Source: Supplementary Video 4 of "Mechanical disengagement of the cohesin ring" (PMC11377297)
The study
The authors use purified fission yeast cohesin, a ring-shaped protein complex, in a flow cell with no cells present. They ask how single cohesins hold one or two DNA molecules, using TIRF fluorescence microscopy and, in other experiments, optical tweezers.

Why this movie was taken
It belongs to the experiments on binding of a second DNA. LD655-labelled cohesin was loaded on long λ-DNA tethered to the surface at its ends, then given circular single-stranded DNA plasmid labelled with MFP488, with cohesin loader and ATP, and washed before imaging. No pulling force is described for this movie. The frames show one merged panel in green and magenta. The colour key is not given; green is probably the single-stranded DNA (MFP488) and magenta the cohesin (LD655). No separate λ-DNA stain is mentioned for this movie. The printed clock runs from 00:00 to 02:29 min:s, about 1 s per frame. Scale bar 5 µm.

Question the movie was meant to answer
How do the single-stranded DNA and cohesin signals behave relative to each other over time?

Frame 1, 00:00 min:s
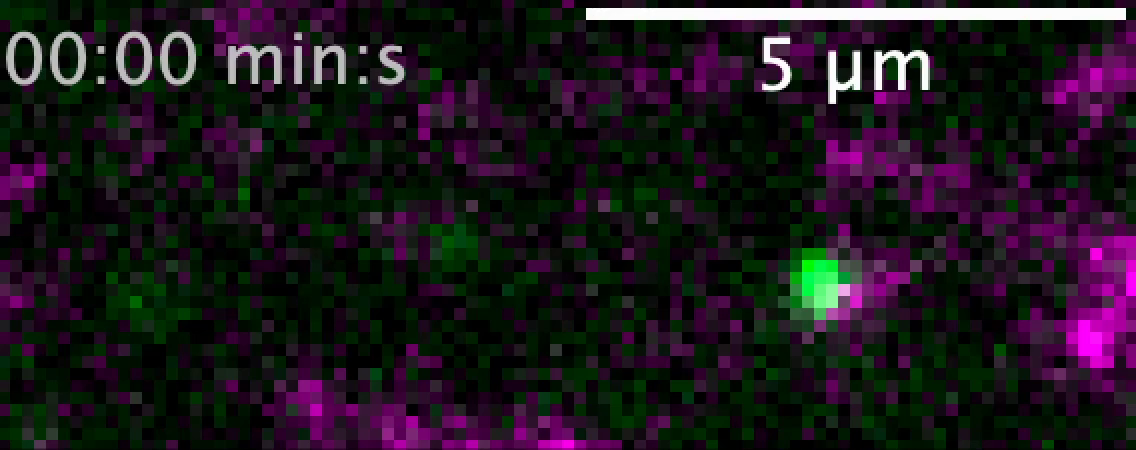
Cohesin is a ring built from two SMC ATPases, a kleisin and an associated HEAT-repeat subunit. With its loader and ATP it can topologically entrap double-stranded DNA and, once loaded, slide along it. Earlier biochemistry with the fission yeast complex showed that loaded cohesin can capture a second DNA if that DNA is single-stranded, a plausible route to sister cohesion behind a replication fork, where single-stranded DNA is exposed. Here the first DNA is λ-DNA held at both ends and not visible, and the candidate second DNA is a flexible single-stranded circle. The movie asks whether cohesin and circle stay together and travel as one unit, as expected if cohesin bridges the two DNAs.

At the start, one single-stranded circle (assuming that marker assignment) sits as a compact, diffraction-limited spot, with a weaker cohesin signal overlapping its flank. That fits a circle held by cohesin on λ-DNA, but the cohesin signal is slightly offset, which could reflect channel misalignment or movement between exposures. Other cohesin signal, brightest near one edge of the field, lacks a comparable circle, so it is probably cohesin without captured DNA or surface-stuck protein. Proximity in one frame cannot prove capture; shared movement would be stronger evidence.

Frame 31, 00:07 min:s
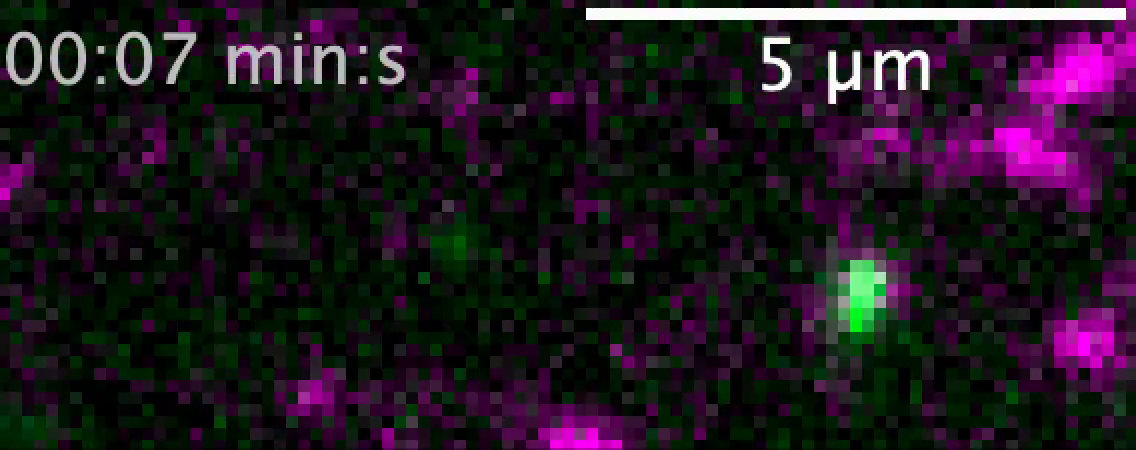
The single-stranded circle and its cohesin stay together while making small back-and-forth excursions, ending about 0.4 µm from where they began. The circle remains one compact spot, and a weaker cohesin signal reappears over its core or rim throughout, overlapping it more fully now than at the start. A faint, immobile single-stranded DNA signal nearby, probably surface-stuck, argues against stage drift. The reversals suggest thermal motion of a cohesin-circle unit, through sliding along λ-DNA, fluctuation of a slack tether, or both. So small a displacement supports linkage but does not yet establish capture.

Most of the remaining cohesin is more mobile. Between the circle and the field edge its signal smears into a changing arch, then concentrates into a bright patch, as expected for rings diffusing on flexible DNA faster than the exposure resolves. That makes my surface-stuck explanation unlikely for this population, although one bright cohesin spot near the edge barely moves. These mobile cohesins carry no visible circle.

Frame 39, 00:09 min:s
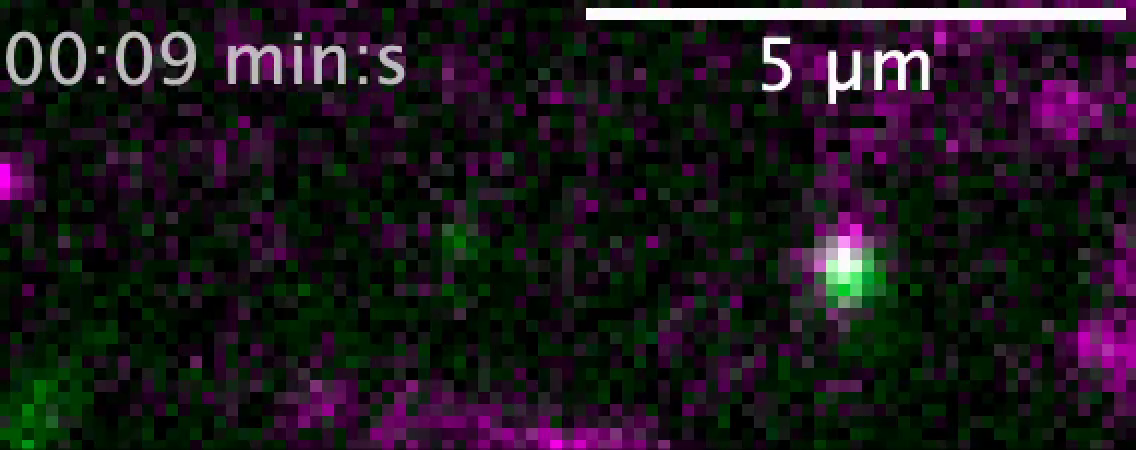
The single-stranded circle and its cohesin make another small excursion and stay associated. At 00:08 the circle's signal stretches into a dimmer, two-lobed streak with cohesin mainly over one lobe. By 00:09 it is compact again, about 0.3 µm from its 00:07 position, and cohesin overlaps its core more strongly. The pair probably moved during the exposure; brief extension of the flexible circle is possible but less likely. Renewed overlap strengthens the case for linkage, though such short travel still cannot separate sliding from tether fluctuation.

Cohesin without a visible circle redistributes more widely. The bright arch near the circle thins and fades to a weak patch, while cohesin at the opposite edge spreads into a line, as expected for rings dispersing along flexible λ-DNA. Movement out of the field or TIRF layer could also cause the fading, so it need not mean unloading. A second, diffuse single-stranded DNA signal brightens in the far corner, without clear cohesin.

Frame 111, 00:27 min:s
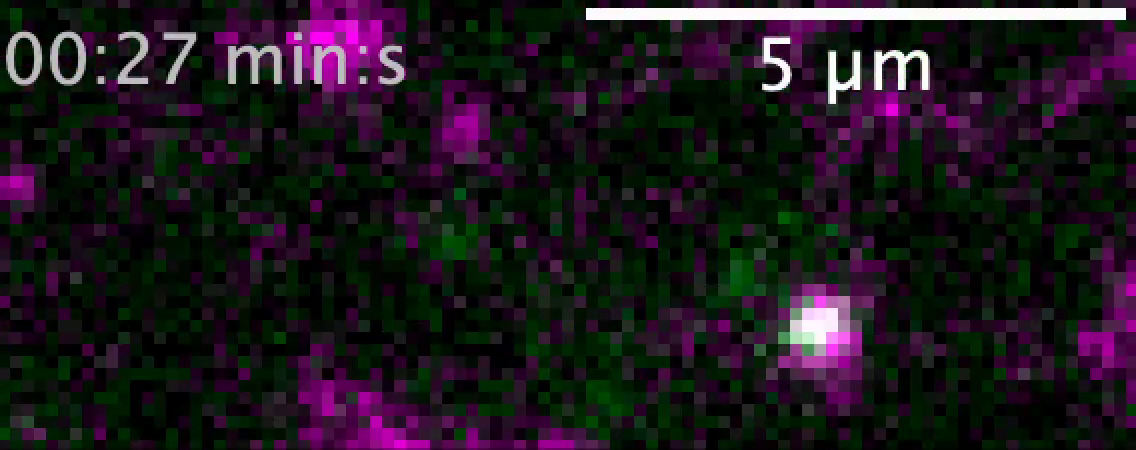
The single-stranded circle and its cohesin remain together for another 18 s, now with a clearer shared displacement. Until 00:24 the circle jitters within about 0.3 µm, with cohesin alternately over its core and at its flank. By 00:27 both have shifted about 0.3 µm further and overlap almost completely, while the faint neighbouring single-stranded DNA spot stays put. This favours a linked unit, though tether fluctuation could still move it. Cohesin signal at the circle is also stronger, perhaps because another ring slid in, or because the complex moved closer to the surface in the TIRF field.

Cohesin without a visible circle travels farther: the weak patch near the field edge re-brightens from 00:12, shifts, separates into two spots by 00:21 and is dispersed by 00:24. Its recovery argues that the earlier fading was not unloading. The later thin lines of signal probably trace rings along λ-DNA. The diffuse corner single-stranded DNA has gone by 00:12, consistent with unbound DNA passing through.

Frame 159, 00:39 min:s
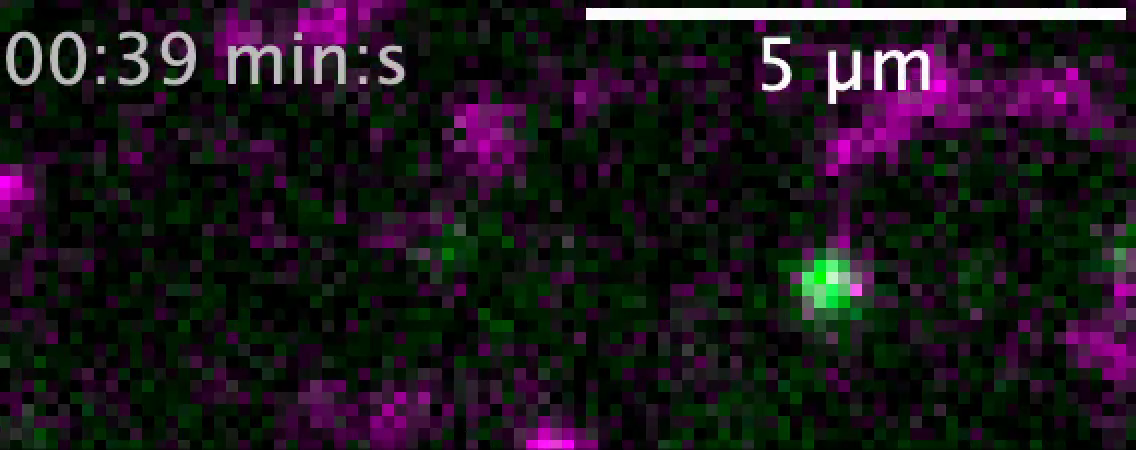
The single-stranded circle keeps a small amount of cohesin, while most of the extra cohesin that joined it at 00:27 leaves. By 00:29 some cohesin sits beside the circle, and by 00:31 only weak signal remains over its core or rim. The circle stays bright as cohesin drops, so the extra signal was more likely a ring passing by, or a λ-DNA fluctuation bringing other rings close, than the complex nearing the surface. Bleaching of some LD655 could contribute. The circle itself shifts back about 0.3 µm by 00:29, then only jitters.

Cohesin without a visible circle reassembles into the nearby arch from 00:33. By 00:35 a thin thread of signal runs from the arch toward the circle, and it persists to 00:39. This probably traces rings moving along λ-DNA that passes through the circle's position, the clearest sign so far that the circle is held on that DNA. Continuous arches and threads are also how stained, slack λ-DNA looks in another movie of this study, where cohesin is a compact spot. The signal I call cohesin could therefore include, or even be, the λ-DNA itself. The circle's much smaller movement may mean a restrained complex, perhaps near a λ-DNA end.

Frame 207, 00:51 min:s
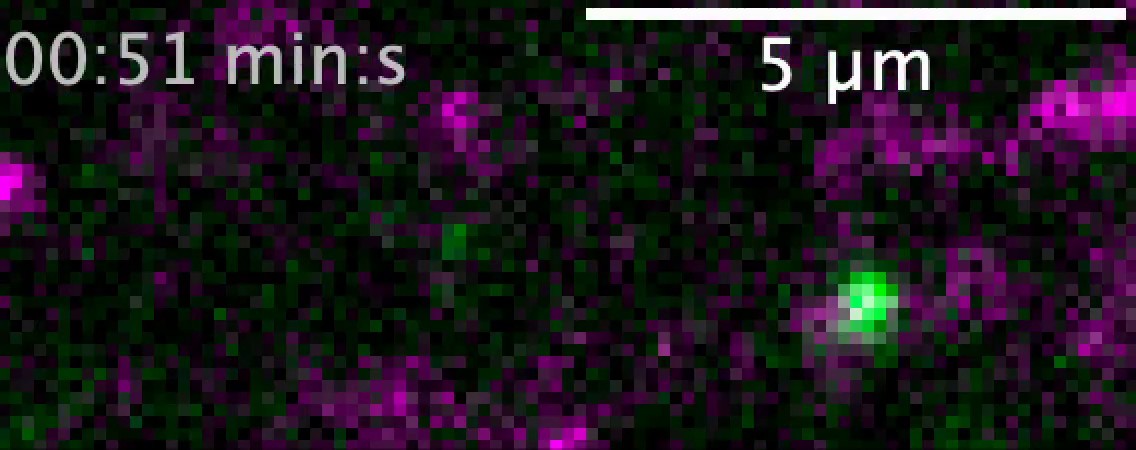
The single-stranded circle stays associated with cohesin but almost disappears for about a second before returning. It jitters until 00:47, dims and spreads at 00:48 and 00:49, and at 00:50 keeps only about a third of its signal, while the cohesin beside it also weakens. By 00:51 it is compact and fully bright again, about 0.4 µm from its 00:39 position, so it was neither lost nor bleached. With both signals low together, the complex probably rose in the TIRF field or moved fast during the exposures. Cohesin at the circle is weak at 00:45, lies on its flank at 00:46 and is strong at 00:47, again suggesting that other rings come and go around a persistently held circle.

The thread toward the arch recurs at 00:41 and partly at 00:47, when cohesin signal also extends beyond the circle on the opposite side. The λ-DNA therefore probably continues past the circle, which weakens my suggestion that it sits near a DNA end.

Diffuse single-stranded DNA appears at several sites at 00:43, including beside the cohesin arch, and has largely gone by 00:45. This is probably unbound DNA passing through, so mere proximity to cohesin does not produce the lasting association seen at the circle.

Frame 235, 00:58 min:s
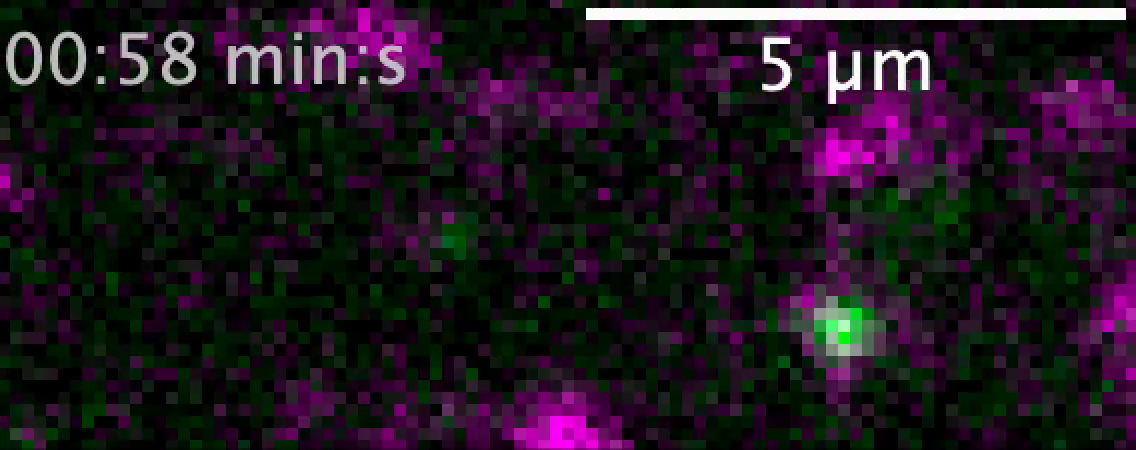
The single-stranded circle makes its largest move so far, and cohesin follows it only in part. From 00:51 to 00:55 the circle drifts about 0.4 µm toward the arch, with cohesin at its flank at first and then overlapping strongly. At 00:56 it dims and lies about 0.5 µm from the brightest cohesin, which has already returned near its usual site; only weak cohesin signal remains at the circle. By 00:58 the circle is about 0.7 µm back the other way, again with cohesin over its core and rim, while the faint neighbouring single-stranded DNA stays put. The shared drift and the reunion favour a linked unit, but the lag shows that most of the cohesin is not carried along with the circle. A thread of cohesin signal again joins the arch to the circle at 00:58, and the reversal runs roughly along it, so sliding on λ-DNA is plausible, although a slack λ-DNA swinging could carry the circle too.

Diffuse single-stranded DNA appears within the arch at 00:56 and is a fainter haze between arch and circle by 00:58. This is probably another unbound molecule; lasting capture is not evident.

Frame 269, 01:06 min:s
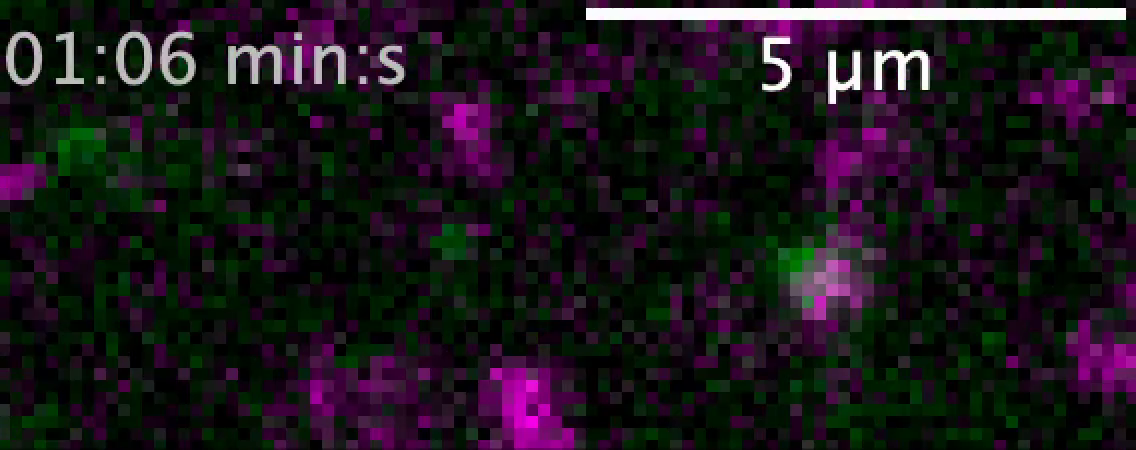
The single-stranded circle makes a larger out-and-back excursion, and most of the cohesin stays behind. From 00:58 to 01:04 the circle drifts about 0.9 µm toward the arch and sideways. It smears at 01:02, probably because it moved during the exposure, and is compact again by 01:03. At 01:02 and 01:03 the brightest cohesin near it is still about 0.6 µm away at the earlier site, joined to the circle by a streak, and only weak signal overlaps the circle's near rim. At 01:05 the circle almost fades out, and by 01:06 it has swung about 0.8 µm back, still dim, with cohesin over part of it. The streak and the return suggest a tether between circle and cohesin, perhaps rings on bent λ-DNA or stretching of the circle itself, but this is not tight joint movement. Much of the return runs across the arch-to-circle thread, so a swinging slack λ-DNA now explains the motion at least as well as the sliding I favoured at 00:58.

The arch spreads into a line by 01:00, then thins, as expected for mobile rings. The haze between arch and circle has gone by 01:00, supporting transient unbound DNA.

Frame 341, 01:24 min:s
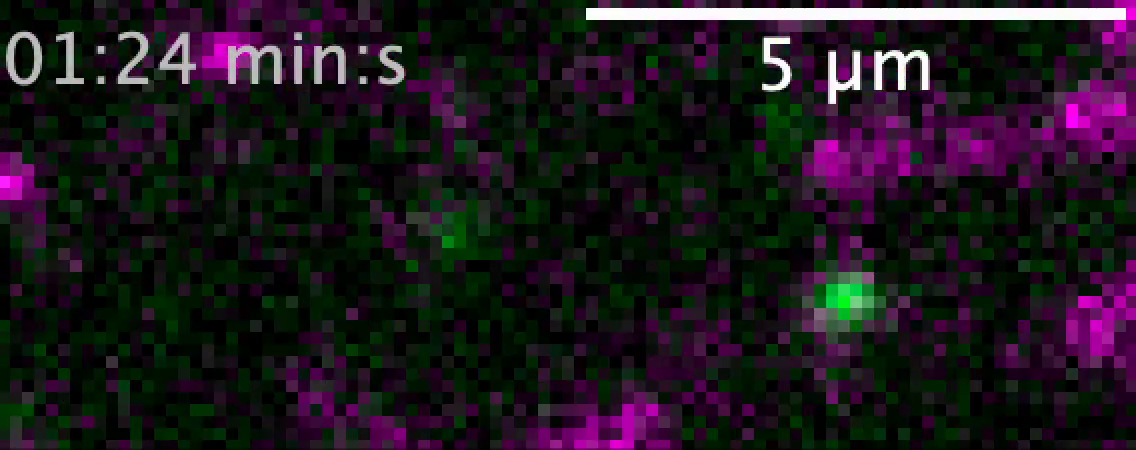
The single-stranded circle settles after its large swing and stays with cohesin for another 18 s. It is compact and bright again by 01:09, so its dimming at 01:06 was not loss or bleaching, and it then jitters within about 0.3 µm. Cohesin over its core becomes strong at 01:15 and 01:18, then falls to a weak rim by 01:24 while the circle stays bright. This again suggests that extra rings visit a circle already held by a smaller amount of cohesin, although LD655 blinking could contribute.

Cohesin signal joins the circle to the arch most clearly at 01:12, and extends from its opposite side at 01:09 and 01:21. By 01:24 the arch has spread into a line reaching the bright cohesin near the field edge. Mobile rings are probably outlining one bent λ-DNA that passes through the circle's position, supporting a slack tether. Diffuse single-stranded DNA near the circle at 01:18 is gone by 01:21, with no sign of lasting capture.

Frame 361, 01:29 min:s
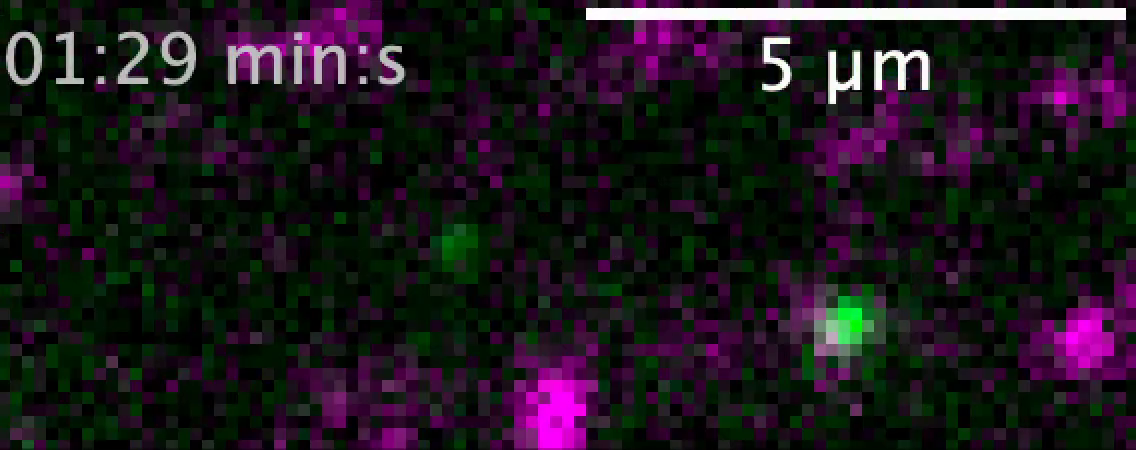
The single-stranded circle stays compact and bright while jittering within about 0.25 µm, and its cohesin stays with it. Cohesin over the circle recovers from the weak rim at 01:24 to strong overlap at 01:27 and 01:28, then lies mainly on one flank by 01:29. That recovery argues against permanent bleaching as the cause of the earlier drop; visiting rings or blinking fit better. A thread of cohesin signal joins arch to circle at 01:26 and 01:27, and at 01:27 signal also extends beyond the circle. Rings moving along this λ-DNA could supply the extra signal, but no single ring can be followed into the circle.

Cohesin without a visible circle rearranges much more. The arch's line toward the field edge breaks up and fades from 01:26, while another patch at the field border splits into two by 01:28 and is one bright, compact spot a second later. This probably reflects rings clustering and dispersing on flexible DNA, or slack DNA folding; newly loaded cohesin is not needed.

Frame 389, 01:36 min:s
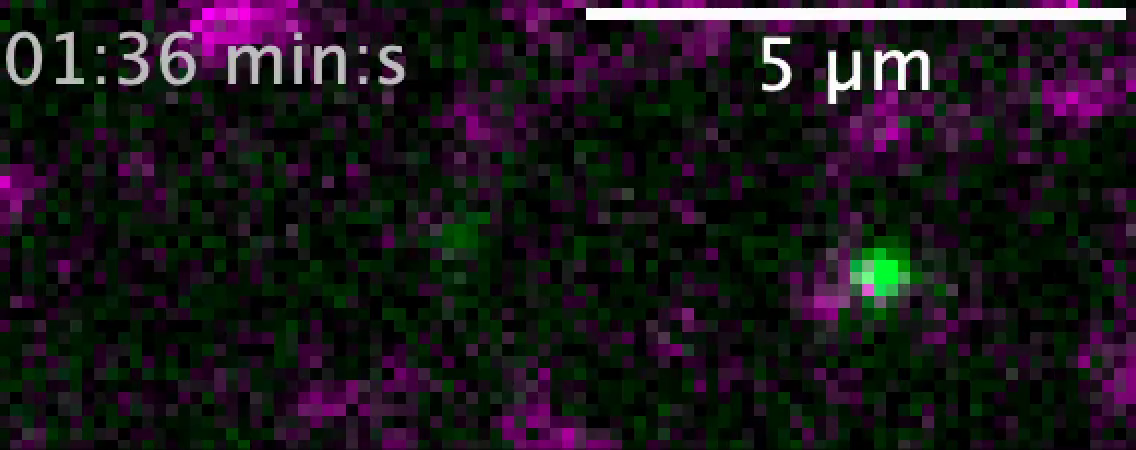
The single-stranded circle makes another joint excursion, but its cohesin now follows less tightly. The circle jitters until 01:32, when strong cohesin covers it, then shifts about 0.45 µm by 01:34 as its signal dims and spreads. It is compact and bright again by 01:35, so this was probably fast motion or a brief rise in the TIRF field. Most of the cohesin does not move with it: a patch stays near the circle's earlier position, about 0.6 µm away, through 01:36, and only weak signal remains on the circle's rim. This suggests that much of the 01:32 signal came from visiting rings on λ-DNA, while a smaller amount holds the circle. The circle stretching away from its cohesin, or brief separation from it, cannot be excluded.

Cohesin without a visible circle keeps redistributing. The compact spot at the field border fades at 01:31, returns by 01:34 and weakens again, so its clustering was reversible, as expected for mobile rings or slack DNA folding.

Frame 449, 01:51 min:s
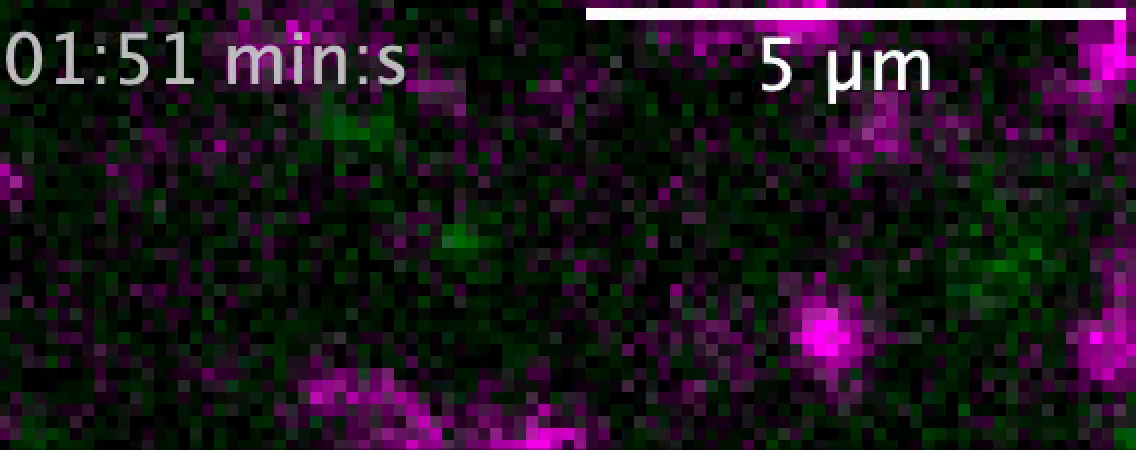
The single-stranded circle leaves its cohesin and disappears within about 3 s, while cohesin stays on at the same site. From 01:36 to 01:43 the circle drifts about 0.7 µm back toward the lagging cohesin, dimming and spreading at 01:38 but bright again at 01:40, until the two overlap almost completely. This reunion weakens the idea that they had separated at 01:36.

At 01:44 the circle's signal jumps about 0.5 µm away from the arch, past the cohesin peak, and leaves a faint trail behind it. Cohesin stretches about 0.35 µm the same way by 01:45, when only a faint single-stranded DNA streak remains, and is back and compact at 01:46, with the circle dark. It stays dark through 01:51. Cohesin at the site is bright during the loss, so a rise of the whole complex out of the TIRF field is unlikely. The circle had faded by only about a third over the preceding 100 s, and bleaching would not by itself move it off the cohesin. Escape from cohesin, intact or broken, is therefore the better reading; a swing like the earlier ones coinciding with bleaching cannot be excluded.

Diffuse single-stranded DNA about 0.9 µm from the site at 01:46, and elsewhere at 01:48 and 01:51, cannot be identified as the released circle, since similar haze appeared by 01:43.

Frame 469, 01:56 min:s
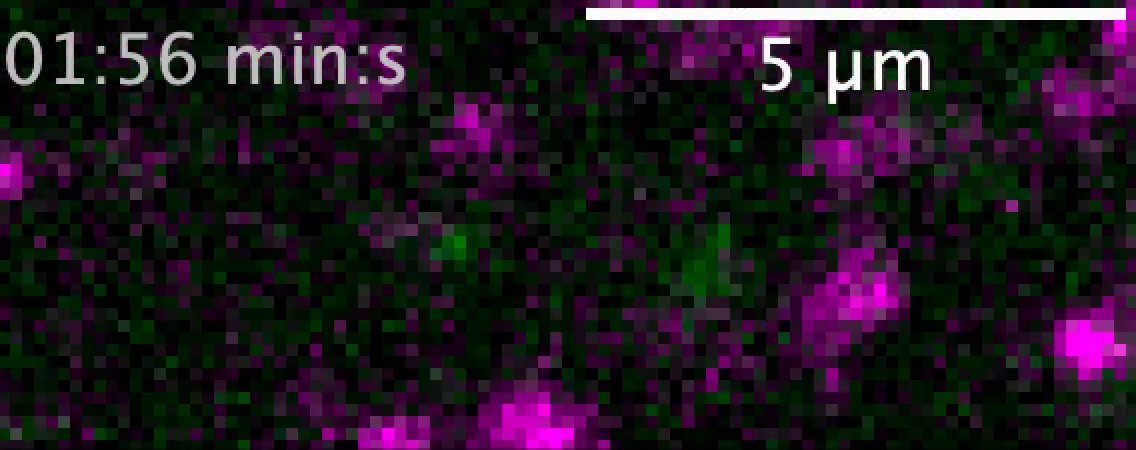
Cohesin at the former circle site keeps moving without any visible single-stranded DNA, so the site has now been dark for at least 10 s. That makes a brief rise out of the TIRF field or short blinking less likely, and fits escape of the circle, although bleaching of MFP488 is not excluded. The cohesin signal branches at 01:52, tightens at 01:53, stretches from 01:54, and by 01:56 its brightest part lies about 0.5 µm from its 01:51 position. This probably reflects several rings spreading along a bent, slack λ-DNA. The shift resembles earlier excursions, so it gives no clear sign that losing a circle freed the complex.

Diffuse single-stranded DNA lingers about 1.5 µm from this cohesin until 01:53 and is nearly gone by 01:54; another haze appears on the opposite side at 01:56. Neither is held at the cohesin, so no recapture is visible. The faint neighbouring single-stranded DNA stays put while mobile cohesin gathers about 1 µm away, arguing against its capture there.

